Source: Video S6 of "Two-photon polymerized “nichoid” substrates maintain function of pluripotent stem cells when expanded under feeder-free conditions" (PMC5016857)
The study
The authors grow R1 mouse embryonic stem cells without a feeder layer on laser-written 3-D microstructures (nichoids), flat glass or decellularized kidney matrix, and compare pluripotency and differentiation markers. On these substrates the cells can form rounded aggregates called embryoid bodies (EBs).

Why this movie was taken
It belongs to the long-term control culture on flat (2-D) glass without nichoids, with LIF (a factor that supports pluripotency) until day 3 and without it afterwards, up to day 21. This movie is from day 20 and shows cells surrounding EBs. It is live transmitted light from an inverted microscope with a consumer digital camera; there is no fluorescent marker, and the colours report nothing specific. Single panel, 320 by 240 pixels. No clock or scale bar is printed, and the frame interval is not stated; many frames in the file are duplicates. The paper does not label the structures in this field.

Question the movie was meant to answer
What do the cells around the EBs do at this late stage on flat glass; does anything in the field change or move, and if so where and with what timing?

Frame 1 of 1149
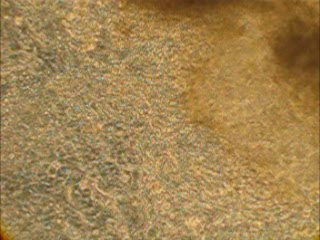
Mouse embryonic stem cells have grown here for 20 days on flat glass, the last 17 or so without LIF, the cytokine that supports self-renewal through STAT3. Once LIF is withdrawn, cells in and around embryoid bodies generally leave pluripotency and form mixtures of the three germ layers, and attached EBs spread an outgrowth of differentiated cells onto the substrate. The culture has reached that crowded stage: light barely passes through the thickest masses, which are probably EB cores many cells deep, and a paler, still thick shoulder of tissue slopes from them into a confluent granular layer. Farther from the EBs, the layer is thinner, and rounded profiles and a few curved, strand-like borders suggest that cells are locally organised rather than uniformly spread. Without a marker, their fates cannot be read from shape.

The movie asks whether this surrounding tissue is active. In other mouse ES cultures, EB outgrowths of this age often contain cardiomyocytes that contract spontaneously, driven by rhythmic calcium release and coupled through gap junctions; migration or slow remodelling would look different, being gradual and non-repeating. One still frame shows no motion, so contractility remains only a possibility to test.

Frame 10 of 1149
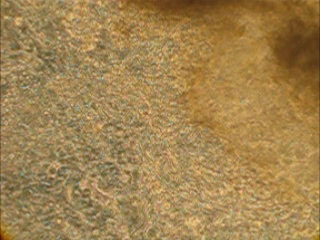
The tissue around the EBs holds its shape over this short stretch, with no contraction, cell migration or spreading that can be told apart from frame-to-frame flicker. The margin where the thick EB shoulder meets the granular layer stays in place, and so do the strand-like borders and rounded profiles farther out. Small differences in fine cell texture are not coordinated in direction, so they are more likely compression than cells shortening.

This stillness does not yet settle whether the outgrowth contains beating cells. The frame interval is unknown, and if these frames span only a fraction of a second, contractile cells could simply be resting between calcium transients, while crawling or tissue spreading would be too slow to register. A beat should appear as a local, directed pull on neighbouring cells followed by recoil to the same positions, and this interval gives a resting reference for spotting one.

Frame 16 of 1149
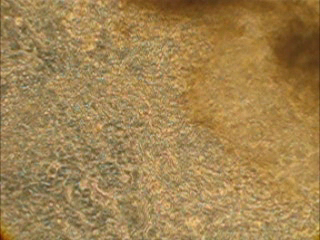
The tissue around the EB stays at rest. The thick shoulder, its lower margin and the adjoining granular layer keep their positions right through the last step, as do the strand-like borders and rounded profiles farther out. Small changes in fine texture have no common direction and do not displace the structures that carry them, so they are not evidence of cells shortening.

The interval therefore extends the resting reference without deciding whether the outgrowth contains excitable cells. In a beating patch, a calcium transient would engage actin and myosin, and the shortening cells would tug attached neighbours toward themselves within a few frames, then let them recoil. Crawling or spreading would instead add up slowly in one direction. Neither pattern has appeared yet, and because the frame interval is unknown, a rest of this length is still compatible with a pause between beats.

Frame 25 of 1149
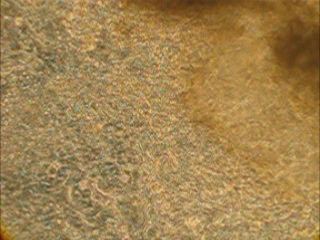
The tissue beside the EB contracts. It rests at first, then within about six frames the granular layer and the shoulder margin are drawn together, reach their greatest displacement near frame 23, and have begun to recoil by frame 25. The pull is directed: tissue on opposite sides of the layer moves inward, and the shoulder is tugged away from the EB core toward the layer. A stage bump or focus change would not make neighbouring regions converge, and the rounded profiles and strand-like borders farther out hardly move.

The pull starts in the layer along the fold at the lower shoulder margin, and a few frames later a second zone, between the notch and the neighbouring EB mass, draws in as well. So the shortening cells probably lie in the layer around the EB, while the shoulder seems largely carried along. Such speed suits a calcium transient driving actomyosin far better than crawling. Cardiomyocytes are the leading candidate, since they arise in mouse EB outgrowths and beat spontaneously (PMC10339090), but one contraction could also come from another muscle-like cell.

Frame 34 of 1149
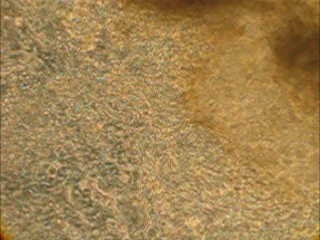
The tissue beside the EB relaxes. The layer and shoulder margin, still strongly drawn in at the start of the interval, slide back along the path of the pull; about half the displacement is gone by frame 27 and roughly nine tenths by frame 34. The notch, the fold and the elongated profiles outside the margin regain their resting arrangement, while the rounded profiles farther out have barely moved throughout.

Relaxation is slower than the pull and tails off gradually. That is expected if calcium is pumped back into stores and out of the cells, crossbridges detach, and stretched junctions, matrix and neighbouring cells then return the tissue to its resting length. Return to the same place shows that the adhesions to neighbours and glass held, and separates this from migration or spreading. A single contraction and recoil does not yet show a rhythm; repetition at a steady interval would point to self-paced cells.

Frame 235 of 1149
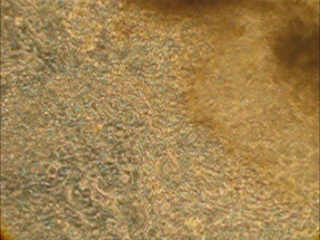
The tissue beside the EB beats repeatedly, with no net remodelling. Six more contractions occur in this interval, 30 to 36 frames apart, the last near frame 223, and by frame 235 the tissue is again almost fully relaxed. Each time the granular layer draws in, the shoulder margin is tugged toward it and both settle back, while the rounded profiles and strand-like borders farther out hardly move.

A pull of a few frames, a slower recoil and a longer rest fit cells that fire by themselves: calcium rises, actomyosin shortens the cells, and adhesions to neighbours and glass pull them back as calcium falls. The regular repetition favours pacemaking cardiomyocytes, which arise in mouse EB outgrowths and beat without nerves, over sporadic twitches of skeletal or smooth muscle-like cells, though no marker decides this. The margin, notch and layer return to their earlier state after every beat, so no lasting migration or spreading is resolved.

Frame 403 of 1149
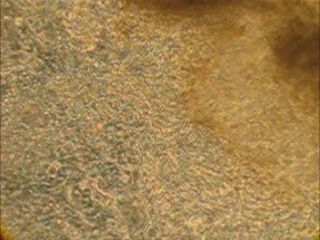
The tissue beside the EB keeps beating, one cycle taking about 33 frames: five contractions fall in this interval, the last near frame 391, and by frame 403 the tissue is relaxed again. In each cycle the layer is drawn in over about six frames and recovers over about ten, then rests for roughly half the cycle. Tissue on all sides moves inward and the shoulder margin is pulled toward the layer, while the rounded profiles and strand-like borders farther out barely move.

A short pull and a longer rest fit cells that fire spontaneously, release calcium, shorten through actomyosin, then relax as calcium is pumped away and their attachments restore their length. Inward motion places the shortening cells in the layer hugging the shoulder rather than in the dark EB core, which moves little. Immature cardiomyocytes, which pace themselves in other mouse EB cultures, are the best guess, but nothing here identifies them. At rest the tissue matches its earlier state, so many cycles have left no visible remodelling.

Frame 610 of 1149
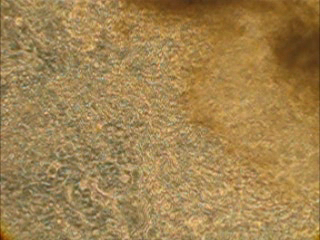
The tissue beside the EB still beats, and its resting architecture is unchanged after six more cycles. The rhythm varies a little: the intervals run from 32 to 40 frames, with the longest wait before the contraction near frame 501. In the latest cycle the pull builds from about frame 593 to a peak near 599 and is nearly gone ten frames later. The layer again draws together and tugs the shoulder margin toward it, while the rounded profiles and curved borders farther out show no matching pull.

Repeated recovery to the same arrangement points to elastic recoil: cell junctions and matrix would store the strain of shortening and return it on relaxation. Continuing to cycle would require ATP for myosin and for the pumps that clear calcium and restore ion gradients. This persistence fits self-paced, immature cardiomyocytes better than sporadic twitches of other muscle-like cells, and modest variation between beats is no surprise for a biological pacemaker, but neither identifies the cells. No lasting spreading or migration is resolved.

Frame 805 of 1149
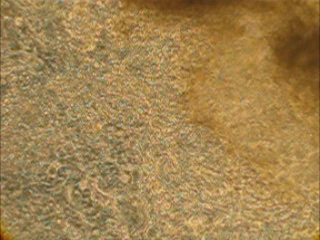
The tissue beside the EB contracts six more times, still 30 to 36 frames apart and with about the same strength as at the start. The latest contraction peaks near frame 795, and by frame 805 the notch, the fold and the adjoining layer are almost back in place, as in every earlier cycle. The rounded profiles and curved borders farther out keep their positions.

The steady amplitude suggests that the cells reset calcium and length on each beat without tiring or pulling their attachments loose. A periodic refresh of the image could not produce this, because the tissue moves inward from opposite sides, in one region only, and at intervals that vary from beat to beat. The contractile behaviour is therefore secure, while its cellular source is not: cardiomyocytes are the leading guess because they pace themselves, and other mouse ES-derived cardiomyocytes contract spontaneously at a similar age, after 19 to 21 days of differentiation (PMC6042741). No migration or spreading is resolved.

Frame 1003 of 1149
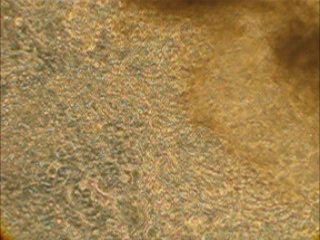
The tissue beside the EB contracts six more times and recovers fully after each, so its resting architecture is preserved. The intervals range from 30 to 38 frames, with the last beat near frame 993, and no extra contraction falls between them, so the rate has not doubled. By frame 1003 the notch, fold and adjoining layer have nearly returned, and the rounded profiles and curved borders farther out have not moved.

Each beat again begins in the layer along the fold and reaches the zone between the notch and the EB mass about three frames later. A constant order and delay suggest that one excitation reaches both zones in turn, probably through gap junctions, rather than two independent pacemakers, which would drift apart. A pull from the first zone that triggers the second by stretch cannot be excluded. Self-paced immature cardiomyocytes remain the leading guess, unproven without a marker or calcium signal. Neither migration nor spreading is resolved.

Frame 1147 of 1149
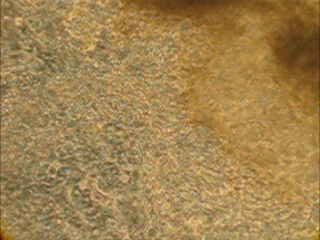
The tissue beside the EB contracts four more times, 32 to 38 frames apart, and relaxes to its resting shape. In the last cycle the pull begins about frame 1125, peaks near 1131 and is almost gone by 1141: the layer draws in from all sides, the shoulder margin and notch are tugged toward it, and then everything slides back. The strength is about what it was in the first beats.

A quick onset, a slower recovery and then a rest fit calcium-triggered shortening and elastic recoil. Across the movie, the margin and the curved borders farther out keep their resting positions, so activity that is repeated, local and directed leaves no visible migration or spreading. The unfailing rhythm, and the same order of the two contracting zones in each beat, fit a coupled patch of excitable muscle cells. Spontaneously beating cardiomyocytes remain the likeliest explanation; calcium imaging or a sarcomere marker such as cardiac troponin T would be needed to test it.

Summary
The tissue around these embryoid bodies (EBs) is an anchored sheet that contracts rhythmically. After LIF withdrawal, other mouse ES cultures leave pluripotency and form, among other cells, self-paced cardiomyocytes in which calcium release drives actomyosin shortening. Here the granular layer hugging the thick shoulder contracts 34 times, first near frame 23 and last near frame 1131. The interval averages 33.6 frames and ranges from 30 to 40, without lasting slowing or loss of strength. Each beat pulls for about six frames, recovers over about ten and rests for roughly half the cycle. Tissue on opposite sides of the layer moves inward, and the shoulder margin is tugged away from the EB core toward it. The pull begins along the fold at the lower shoulder margin and reaches a second zone, between the notch and the neighbouring EB mass, about three frames later. Junctions and matrix probably restore cell length, since the tissue returns to the same arrangement each time. No net migration or spreading is resolved. Without a frame interval, no rate in beats per minute can be given.

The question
The movie answers it: the cells around the EBs beat spontaneously. The contracting zones lie in the layer beside the shoulder; the shoulder seems largely carried along, the dark EB core moves little, and the rounded profiles and strand-like borders farther out hardly move. Every beat shows inward motion and recoil, which a stage bump, focus change or compression refresh would not produce. The displacements are small, well under 1% of the field's width, so they are easily missed by eye. Companion movies of this flat-glass culture, at days 15 and 20, also show repeated beats, so this field is not exceptional. Cardiac identity fits best but is not shown.

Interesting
First, the rhythm is regular: intervals vary by only about 8%. That is not a rule in this culture, because a companion day-20 movie has irregular beats and one pause about three times its usual interval. One dominant pacemaker group may drive the patch seen here. I am confident of the regularity, but not of its cause. Calcium imaging at a known frame rate, plus If-channel block with ivabradine, which slows mouse ES-derived cardiomyocytes overexpressing the If channel HCN4 (PMC4575154), would test it.

Second, the zone by the fold leads the other in all 34 beats, by about 8% of a cycle. The tissue between them is drawn first toward the leading zone and then the other way. A fixed lag suggests that one excitation travels through coupled cells, rather than two pacemakers running side by side. I am fairly sure of the order and unsure of the mechanism: gap-junction conduction is likeliest, but stretch from the first zone could trigger the second. Calcium imaging with gap-junction block, and blebbistatin to remove the pull while leaving excitation, would separate these.

Third, the inward motion suggests that the contractile cells lie in the outgrowth rather than the EB core. I am moderately sure, because thick tissue hides fine motion and could also shorten. Troponin T staining after motion mapping would show whether cardiomyocytes fill the two zones.

